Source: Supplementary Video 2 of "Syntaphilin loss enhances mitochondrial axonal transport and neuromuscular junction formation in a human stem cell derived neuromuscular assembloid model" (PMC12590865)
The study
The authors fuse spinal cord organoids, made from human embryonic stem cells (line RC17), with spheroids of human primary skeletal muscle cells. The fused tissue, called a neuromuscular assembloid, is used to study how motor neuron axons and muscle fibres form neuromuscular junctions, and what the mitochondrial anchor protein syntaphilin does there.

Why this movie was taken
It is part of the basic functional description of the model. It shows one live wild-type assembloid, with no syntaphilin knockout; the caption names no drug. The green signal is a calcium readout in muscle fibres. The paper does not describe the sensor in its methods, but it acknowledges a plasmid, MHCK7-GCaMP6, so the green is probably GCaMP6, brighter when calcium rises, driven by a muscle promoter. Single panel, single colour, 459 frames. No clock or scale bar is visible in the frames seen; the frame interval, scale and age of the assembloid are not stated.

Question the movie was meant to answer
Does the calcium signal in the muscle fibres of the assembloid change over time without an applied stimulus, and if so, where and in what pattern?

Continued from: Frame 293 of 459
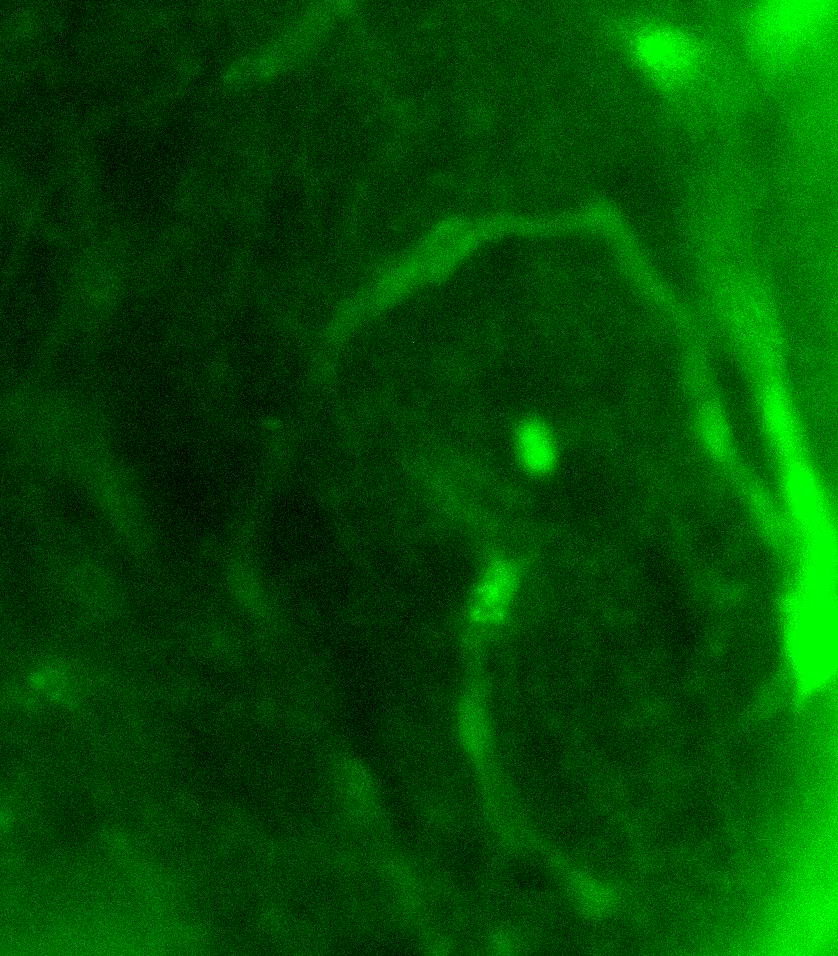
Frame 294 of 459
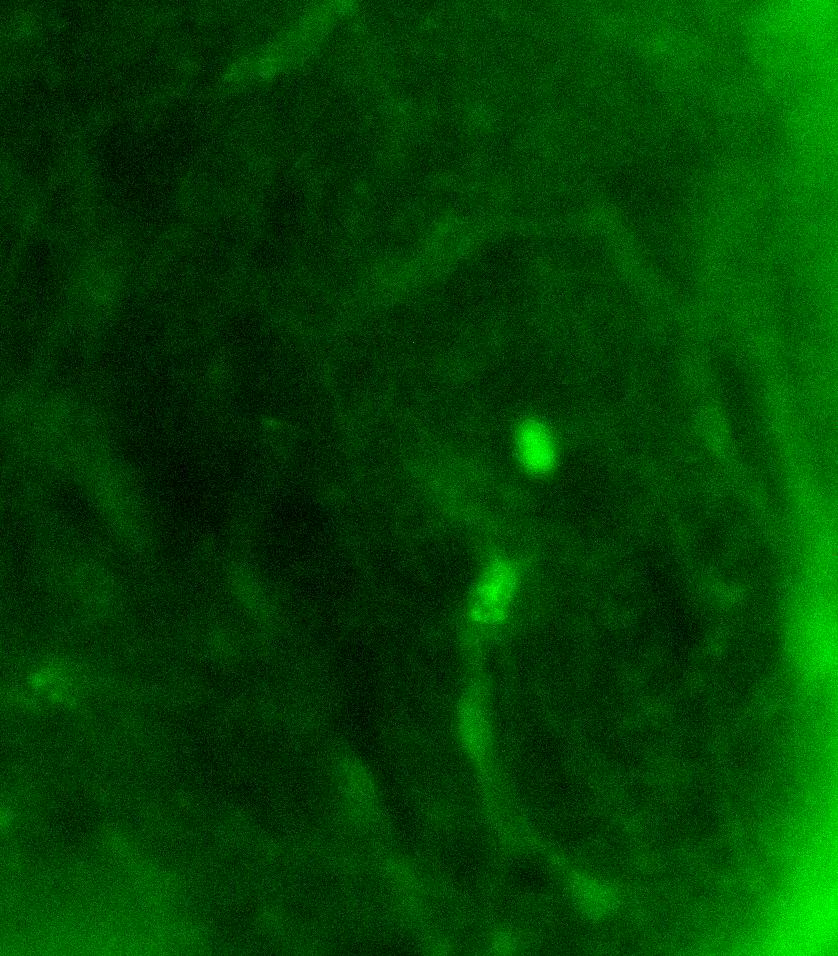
Both active muscle units have cleared their calcium within one frame, including the marginal fibre straight after its strongest release. The arch falls to a faint trace, while the marginal fibre, the spot near the upper margin and the diffuse signal between them sink together to about a tenth of their peak rise. This again fits one fibre or a tightly coupled group. The upper corner of the tissue margin dims with them, so the unit extends there too, or another fibre coupled to it stops with it. The slender fibre and oval body hold steady, arguing against a loss of light or focus.

Release has probably stopped, letting SERCA refill the stores, with even the large calcium load handled inside one frame interval. The shared darkness is weak evidence for a common burst of input ending: the marginal fibre was bright at both 292 and 293, while the arch went dark at 292 and then fired afresh, so only its usual gap between releases coincides with the marginal fibre's stop. The fibres keep their positions, so no relaxation from a contraction is visible.

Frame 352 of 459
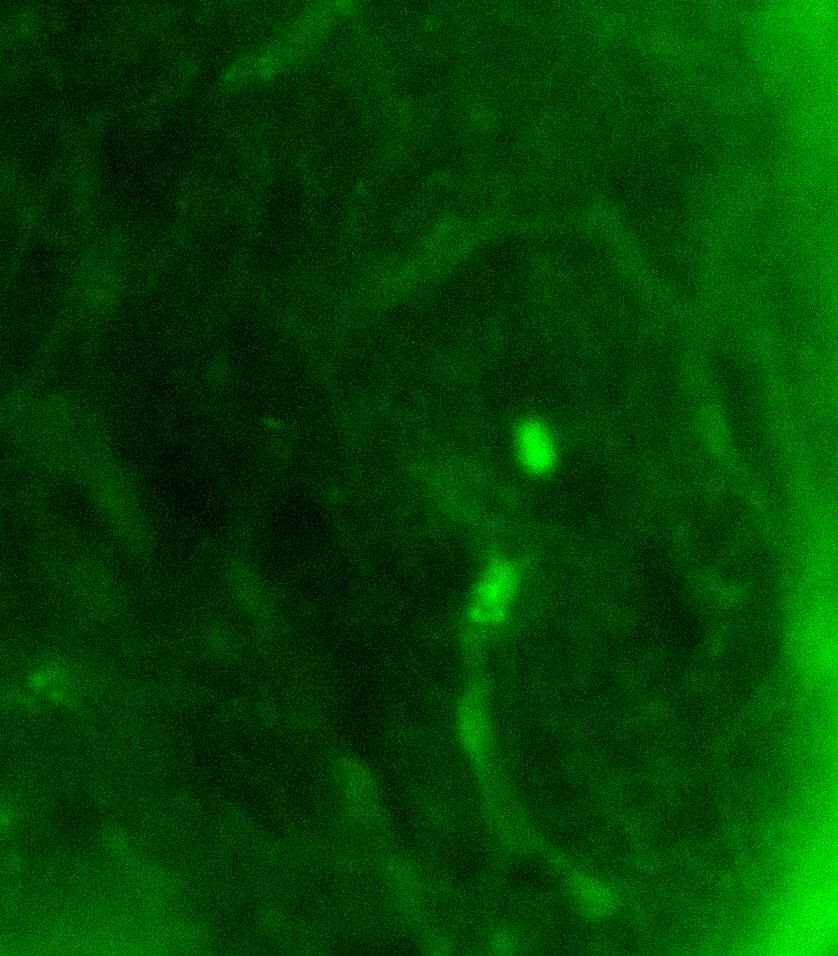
Five groups of muscle cells now release calcium, and the arched fibre does so almost continuously on every second or third frame. It fires at 323, 334, 336 and 341, and on nearly every odd frame from 339 to 351, clearing between, so its store keeps refilling. The marginal fibre fires alone at 313, with the arch at 309, and stays raised from 328 to 332, as repeated or sustained firing would keep it; it is mostly quiet after 338. Strong release in either one without the other again argues against obligatory coupling.

At 324 the short fibre near the upper edge fires along its length, into a long thin strand that curves away from the arch. The slender fibre fires at 319 and, as strongly as at 187, at 346, again only in its swelling and upper half. The fan of thin strands beside it brightens at 307 and 318, then repeatedly at 342 to 343 and 345 to 349. It may be a sheet of thin myotubes, or one flattened cell whose myofibrils shape the signal. At 342 it fires while the slender fibre barely changes, so the two are separate units. Motor input and intrinsic excitability remain unresolved.

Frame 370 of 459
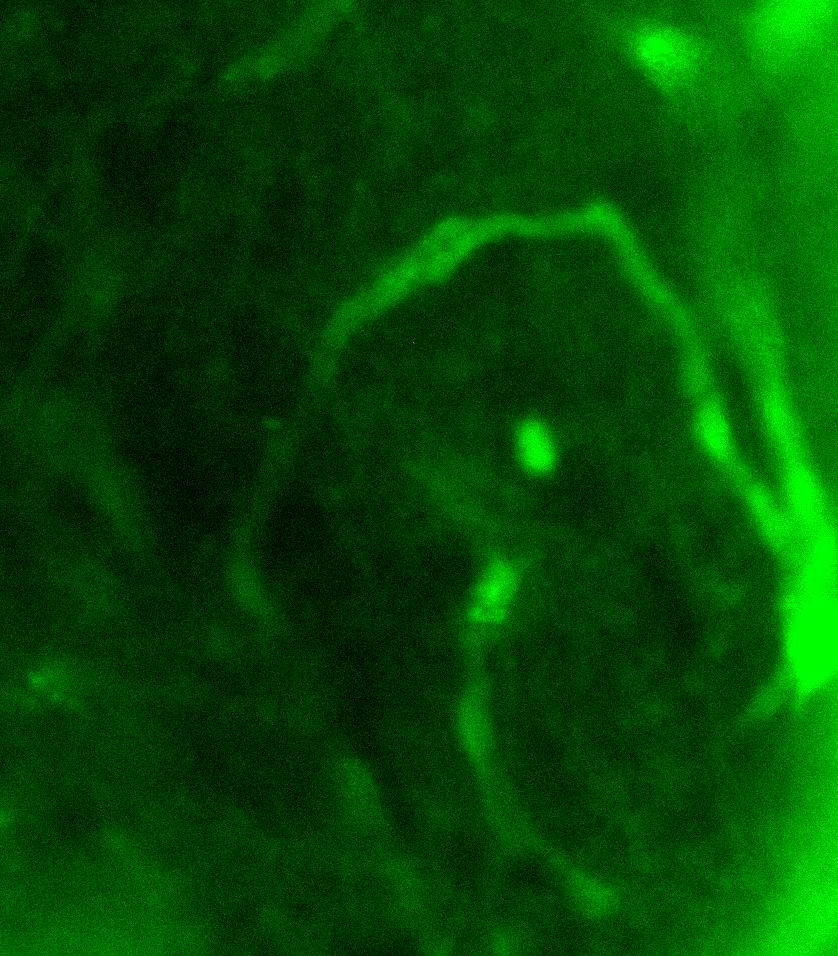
The arched fibre fires on every second frame, and the marginal fibre cuts across that rhythm at its own times before both release together. From 353 to 367 the arch lights on each odd frame, eight releases in a row, with the smallest at 361, and is near rest on the even frames between. It then pauses at 368 and 369 and is lit again at 370. Its release does not fade with repetition, so its store probably refills between events. The marginal fibre fires at 357 with the arch, at 360 and 364 while the arch is dark, and at 370 with it, in one of their strongest joint events so far. The strong signals at 370 could reflect summed action potentials, perhaps from a shared burst of motor input, though weak coupling or chance overlap also fit.

The hooked end lights with the arch and not with the marginal fibre at 364, so it probably belongs to the arch. The spot near the upper margin and the upper corner follow the marginal fibre in timing and strength, which supports a longer or tightly coupled unit. The fan beside the slender fibre brightens at 353 and more weakly at 369. The oval body stays steady.

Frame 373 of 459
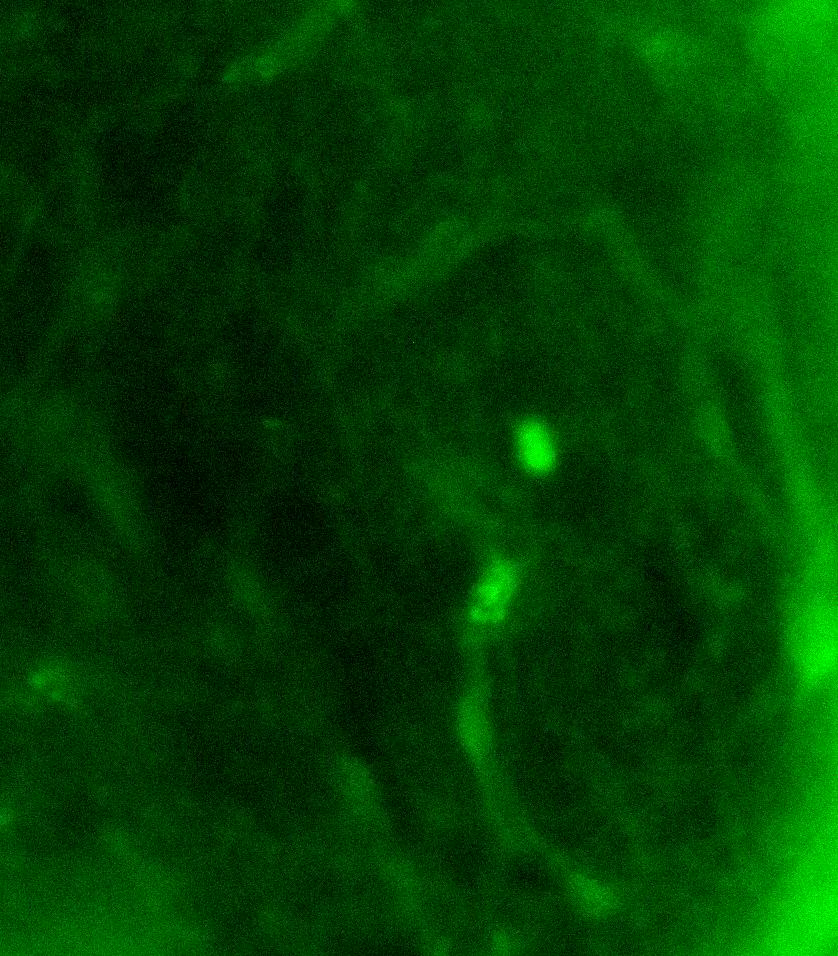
The two main muscle units come out of their joint release separately, swapping activity from one frame to the next. After both are bright at 370, the arch has cleared by 371 while the marginal fibre climbs to its highest level yet. At 372 the arch is bright again along its far limb and its neighbour is near baseline. By 373 the arch has cleared and the marginal unit is at most faintly raised. The arch therefore made two distinct releases with near-complete clearance between them, as in its earlier alternating runs, while the marginal fibre held release across two frames.

The strong joint release did not end together, so nothing here suggests a common burst stopping. Obligatory coupling is again unlikely, but separate motor inputs and intrinsic firing remain possible. The hooked end is dark at 371 and lit at 372, confirming that it follows the arch. The upper spot and corner peak with the marginal fibre instead, which favours one long or forked unit.

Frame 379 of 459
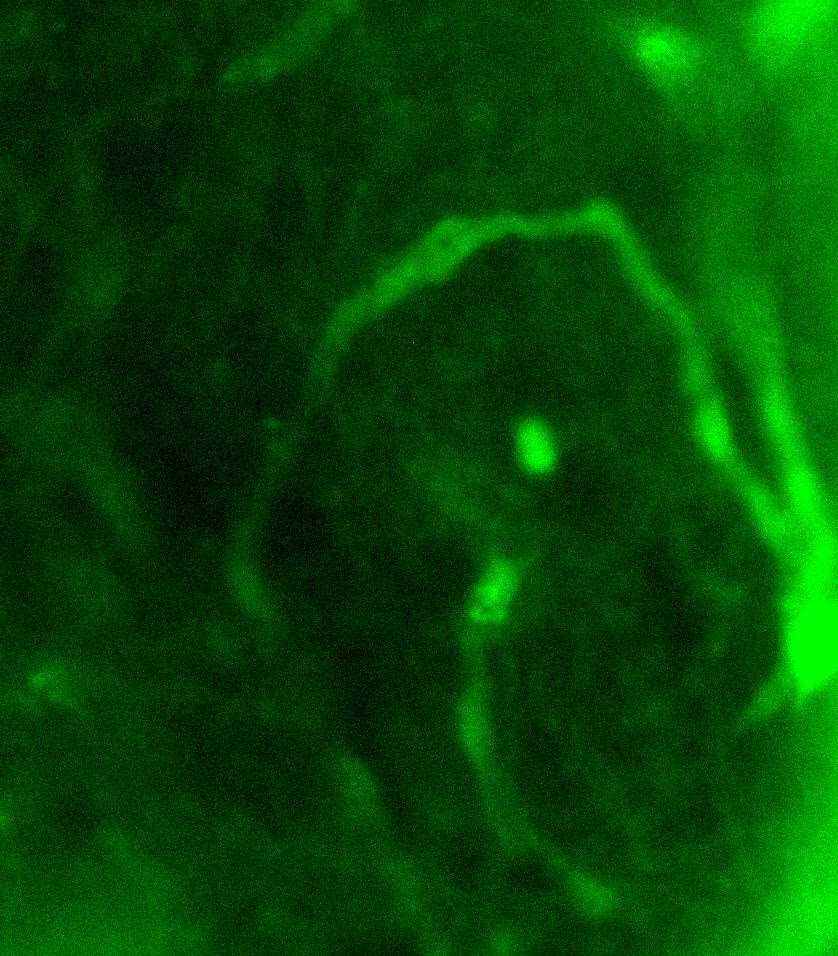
The arch is still releasing and clearing calcium in rapid alternation: up at 375, 377 and 379, back to a faint trace at 376 and 378. With 370 and 372, that makes five separate releases in ten frames, and those at 377 and 379 are stronger than at 375 and reach the far limb, so its store shows no sign of running down. This looks like repetitive firing, but near-complete clearance between neighbouring frames means faster cycles could be missed, and the apparent rhythm may partly reflect sampling. The fibre has sped up over the recording: early on it was lit about once in seven frames, and now on about every second one. Rising motor drive or growing excitability of the fibre could cause this.

The marginal fibre keeps a different schedule: active with the arch at 375, almost silent at 377, active alone at 378 and with it again at 379. The upper spot follows each change and strengthens from 378 to 379, so the marginal unit's own calcium probably rises, beyond simple overlap with the arch. Partly shared motor input or independent excitability would both fit.

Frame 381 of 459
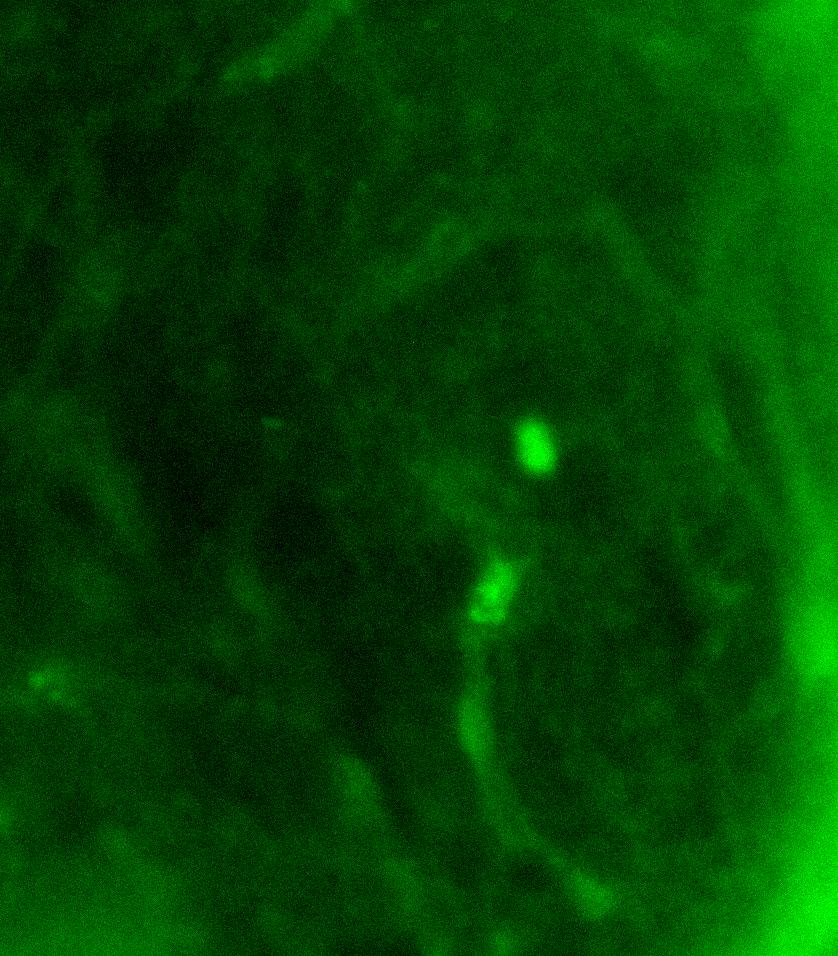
Both main muscle units come to rest, the arch first and the marginal fibre one frame later. By frame 380 the arch and its far limb have fallen to a faint trace, while the marginal fibre still holds moderate calcium; by 381 it too is near baseline. The upper spot and corner step down with the marginal fibre, again as one long or tightly coupled unit would.

The arch stays dark at 381, so its run of releases on every second frame stops here, at least for now. The last one, at 379, was strong, so an emptied store is an unlikely reason; more probably the drive paused, whether motor input or the fibre's own pacing. The marginal fibre cleared a large load within one frame after 293, so its lingering signal at 380 probably reflects release that ended later, or a weaker further release, more than slow SERCA pumping. The slender fibre and oval body hold steady.

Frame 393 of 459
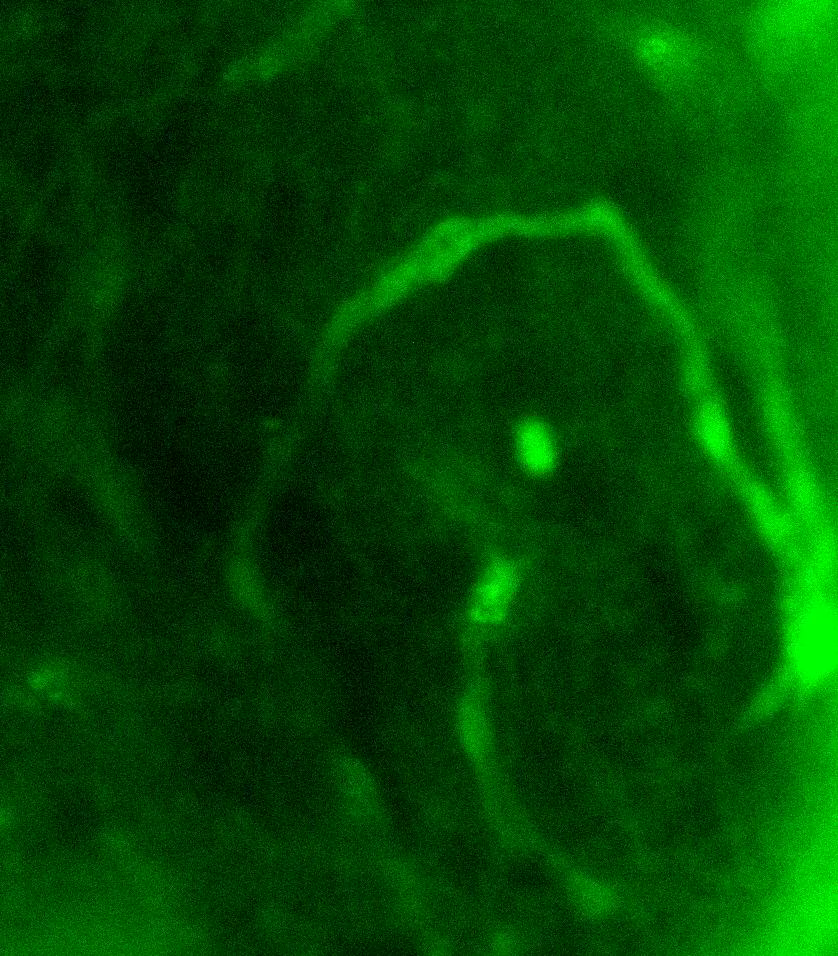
The arch resumes releasing calcium after only a brief pause, again on alternate frames, while the marginal fibre fires twice. The arch is strongly lit at frame 383, through its far limb and hooked end, then progressively weaker at 385, 387 and 389 before it recovers fully at 391 and fires again at 393. It drops to near baseline on the frames between, so these are separate events and not one slow decay. The stepwise fall could be successive smaller releases, or a regular rhythm caught at gradually shifting phases. The full recovery by 391 argues against an exhausted store.

The marginal fibre fires strongly at 388, when the arch is dark, and again at 393 with it; the upper spot and corner rise both times. It is silent during the arch's strong releases at 383, 385 and 391, again against obligatory coupling but compatible with partly shared motor input or independent excitability.

At 385 the short fibre near the upper edge and its thin strand light again, more weakly than at 324, and fade by 387. The fan beside the slender fibre brightens at 384, 386 and 389, one or more frames apart from that fibre. The oval body holds steady, and no shortening is evident.

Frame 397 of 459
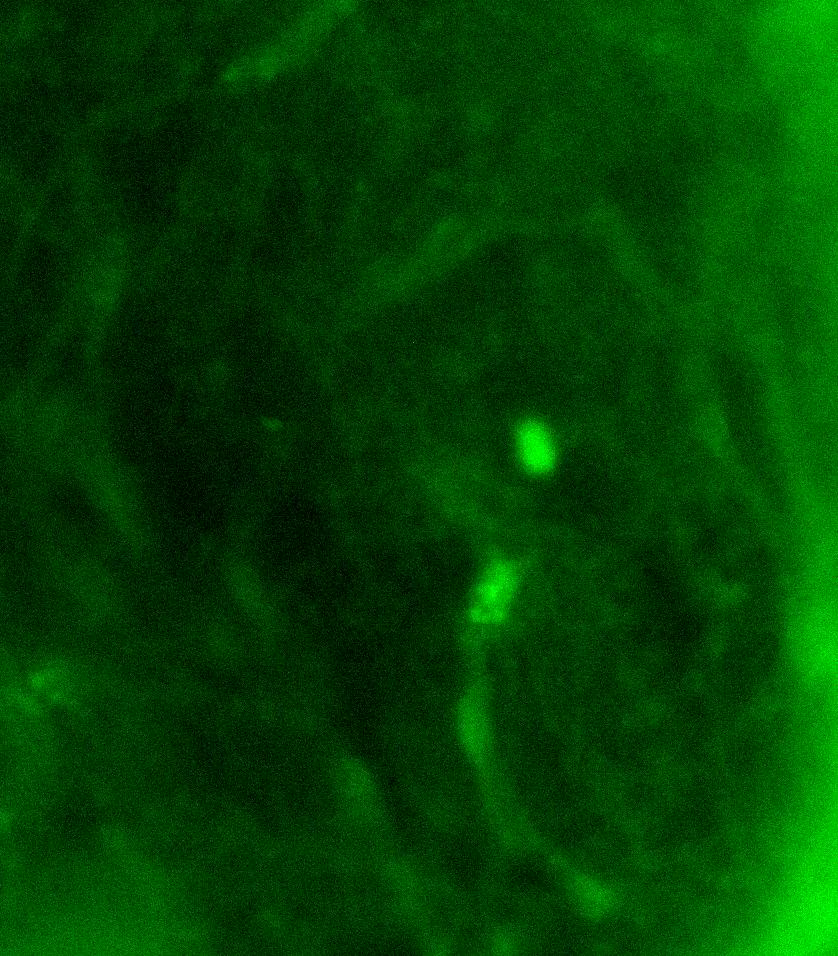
The two main muscle units hand activity back and forth from frame to frame, then both come to rest. After their joint release at 393, the arch has cleared by 394 while the marginal fibre stays raised. At 395 the arch is bright again through its far limb and hooked end, with its neighbour near baseline. At 396 they swap once more, and by 397 both are quiet. The upper spot follows the marginal fibre at every step, again as one long or tightly coupled unit would.

The arch's release at 395 after near-complete clearance continues its alternate-frame run from 383, so seven brief releases follow one another without a lasting rise in baseline. Such clean exchange argues against obligatory coupling. It need not mean true antagonism: two independent rhythms, from separate motor axons or intrinsic excitability, sampled this coarsely could look alternating. The fan brightens faintly at 394; the slender fibre and oval body hold steady.

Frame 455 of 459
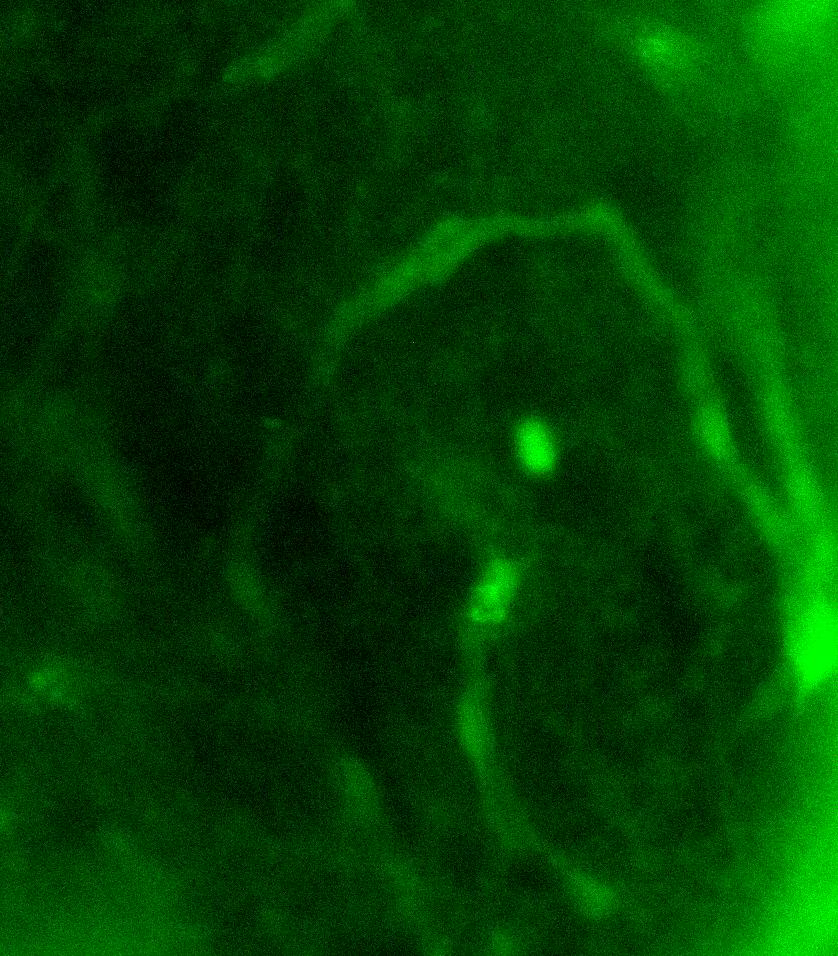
The two main muscle units keep releasing calcium separately and together, so spontaneous activity persists almost to the end of the recording. The arch still fires on nearly every second or third frame, strongly at 398, 414, 431, 436 and 442, with smaller releases between 447 and 453. The marginal fibre fires more often than before, about every third or fourth frame, and strongly at 405, 412, 443 and 449. At 405 and 443 it is bright while the arch is dark; at 414 and 436 the arch is bright alone; at 412, 431 and 455 both are active. The upper spot again follows the marginal fibre in timing and strength, as one long or tightly coupled unit would.

At 438 the slender fibre fires in its swelling and upper half, as strongly as at 187 and 346, while its lower end again stays unchanged. The repeat in the same stretch favours a fixed boundary, such as two cells joined end to end, over a wave caught partway.

The strong late releases argue against depleted stores or failing excitability. Solo activity argues against obligatory coupling, while joint events could reflect shared motor input or two independent rhythms overlapping. Without blocking acetylcholine receptors this movie cannot decide between nerve drive and intrinsic firing.

